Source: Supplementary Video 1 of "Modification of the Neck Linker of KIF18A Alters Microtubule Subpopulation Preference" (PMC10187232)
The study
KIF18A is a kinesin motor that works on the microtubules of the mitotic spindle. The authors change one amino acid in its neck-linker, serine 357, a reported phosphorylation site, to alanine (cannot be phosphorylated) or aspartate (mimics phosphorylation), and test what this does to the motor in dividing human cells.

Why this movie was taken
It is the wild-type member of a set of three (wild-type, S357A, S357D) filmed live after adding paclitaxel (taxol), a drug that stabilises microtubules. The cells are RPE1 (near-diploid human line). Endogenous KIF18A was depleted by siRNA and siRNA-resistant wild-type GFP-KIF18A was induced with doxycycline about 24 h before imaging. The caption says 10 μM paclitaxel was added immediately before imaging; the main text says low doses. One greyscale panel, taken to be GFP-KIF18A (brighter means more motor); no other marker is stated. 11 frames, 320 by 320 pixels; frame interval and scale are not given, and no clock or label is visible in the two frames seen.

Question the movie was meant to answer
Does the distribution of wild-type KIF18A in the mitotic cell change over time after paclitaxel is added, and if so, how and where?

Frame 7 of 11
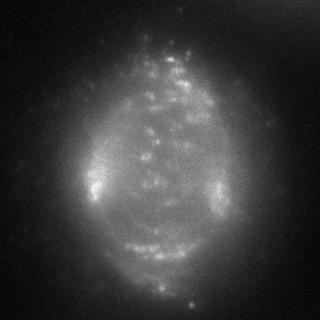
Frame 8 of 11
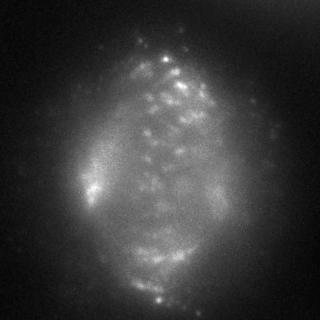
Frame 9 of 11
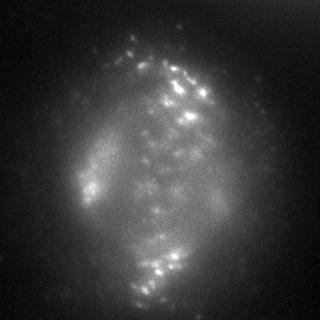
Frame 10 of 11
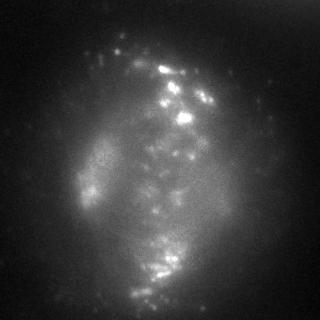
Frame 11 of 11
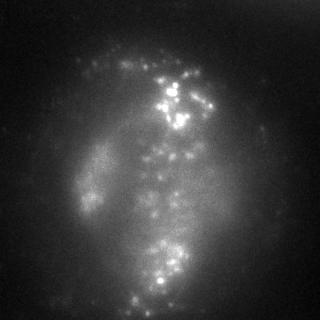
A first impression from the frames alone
Two-step response: the spindle changes shape first, then KIF18A piles up at the equatorial margins. Frames: most of the pole-to-pole shortening occurs by frame 7. The steep brightening of both margins comes in frames 7-9, as the shortening pauses and the pole that was brightest early sinks into haze. Puncta are already present at the margins from frame 5, so the phases overlap, but their peaks are offset. Known: KIF18A is a plus-end motor, and taxol is reported to promote its accumulation at fibre ends. Inference: accumulation may need a reorganised track (long, stable or clustered plus ends at the margins) rather than following directly from drug binding. A simple 'stabilise, then walk to the end' model would predict early filling of the existing central fibre ends, yet these dim first.

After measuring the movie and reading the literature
Spindle shape shifts before motor spots brighten
After taxol one cell's spindle shortened by a quarter before bright KIF18A spots grew at its equatorial edges, but a second cell gathered spots with little shortening; both widened first, and whether shape change causes the gathering is untested.

The question is whether taxol must first reshape the spindle before KIF18A gathers at microtubule ends. That cause cannot be tested here: there is one cell per condition, no tubulin label, no z-stack and no matched vehicle control.

In the wild-type cell the described order is present. Pole distance falls from 171 to 124 pixels by frame 7, half of it by about frame 4.4. Compact spots at the equatorial margins stay near baseline to frame 5, then reach nearly seven times baseline by frame 9, half-way at frame 7.0-7.8 over 16 settings. At 30 s per frame the lag is 80-100 s.

Several measurements weaken it. Raw signal at the lower margin rises almost in step with shortening, and at the upper margin falls. One pole fades strongly after frame 7, so the reported pause is not reliable. In S357D the spot score rises without new piles, so sharpening alone can lift it.

Large shortening before spots holds in one of two testable cells. In S357A, which the authors find localises like wild type, margin spots are three-fold at frame 5 and four-fold at frame 7, with 3 and 5% shortening. Large shortening is therefore not required in that cell. Scaled to its own small range, however, the first 2% of shortening still comes slightly before the spots, within a few pixels of tracking noise.

Another shape change does repeat. The outline widens along the equator before the spots in both cells, at three thresholds. This favours the reader's broader idea, but the width comes from the same GFP and could be dim early motor arrival or focus. S357D also widens although already loaded.

The claim that central ends only dim fails: they recover to 1.5-fold in wild type and rise nearly seven-fold in S357A.

Undrugged cells show no large margin piles. In media-6 the spindle does not shorten, yet margin spots rise about 2.5-fold before anaphase, so part of a rise can occur without drug.

The simplest account, which I put at about 60%, is two parallel responses to taxol: quick shape change and slower build-up on stable ends. Motor speed near 100 nm/s on taxol microtubules makes one half-spindle transit 40-55 s by my estimate. This is inference.

The paper reports accumulation and attributes it to less dynamic ends. Figure S2 shows these cells without measuring order. PMC6337737 reports taxol-promoted end accumulation in fixed cells. Only the order, in two cells, is left as new.

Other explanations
1. Remodelled track needed, in the widening form (about 17%). For: outline height grows before puncta in 2 of 2 cells. Against: height is measured from the same GFP, so it may be dim early motor arrival or focus change; S357D also widens 19% although already loaded. The large-shortening form is contradicted by S357A.
2. Tilt or focus drift as the main cause of the lag (about 15%; likely contributor). For: left-pole contrast dips at frame 3 and recovers while the right pole fades; compact-spot metrics depend on focus; raw margin signal lacks the lag. Against: margin puncta rise 6-7x while central puncta in the same frames rise at most 1.5x; both poles clear at frame 7; accumulation recurs in S357A.
3. Ordinary mitotic progression (about 5%). For: margin puncta rise about 2.5x (315 to 780-816) in undrugged media-6 before anaphase, against my earlier by-eye view. Against: its axes stay 19-21 and 26-27 px, with no shortening, and media-4 shows small spots along the whole plate. Intervals and scale differ.
4. Drug arrival delay alone (about 3%): would delay both responses alike.

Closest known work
PMC6337737 (opened), nearest outside paper: 10 micromolar taxol for 10 min stabilises K-fibres and promotes KIF18A end accumulation (citing Kim 2014). Same: drug, dose, accumulation. Differs: fixed cells, no time course, no spindle shape.
PMC10187232 (opened): same cells; accumulation reported, order not discussed in passages read.
PMC3213134 (opened): KIF18A tail needed for end accumulation; the taxol passages found are in vitro only.
PMC11549086 (HURP and KIF18A): search result only.
Left as new: only the order of widening, shortening and puncta, in two cells. Stumpff 2011 and Kim 2014 were not found, so known only through citing papers. Taxol shortening spindles is my recollection of older literature; searches returned no paper to check.

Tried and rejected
Pole tracking in S357A failed after frame 9 as the left pole vanished; later lengths were dropped. Edge-based length failed from frame 8. S357A outline width, half-way at 7.3 against 6.4 for margin peaks, does not lead, but the threshold follows a fading body. Summed central peaks in WT gave no usable timing. S357D gains sharpness and puncta score without new piles by eye, so the puncta metric can rise from sharpening alone; this counts against relying on it. media-6 puncta used scaled filters on smaller images, so its 2.5x is not directly comparable. media-4 was viewed only. Searches for Stumpff 2011, Kim 2014 and taxol spindle shortening failed.

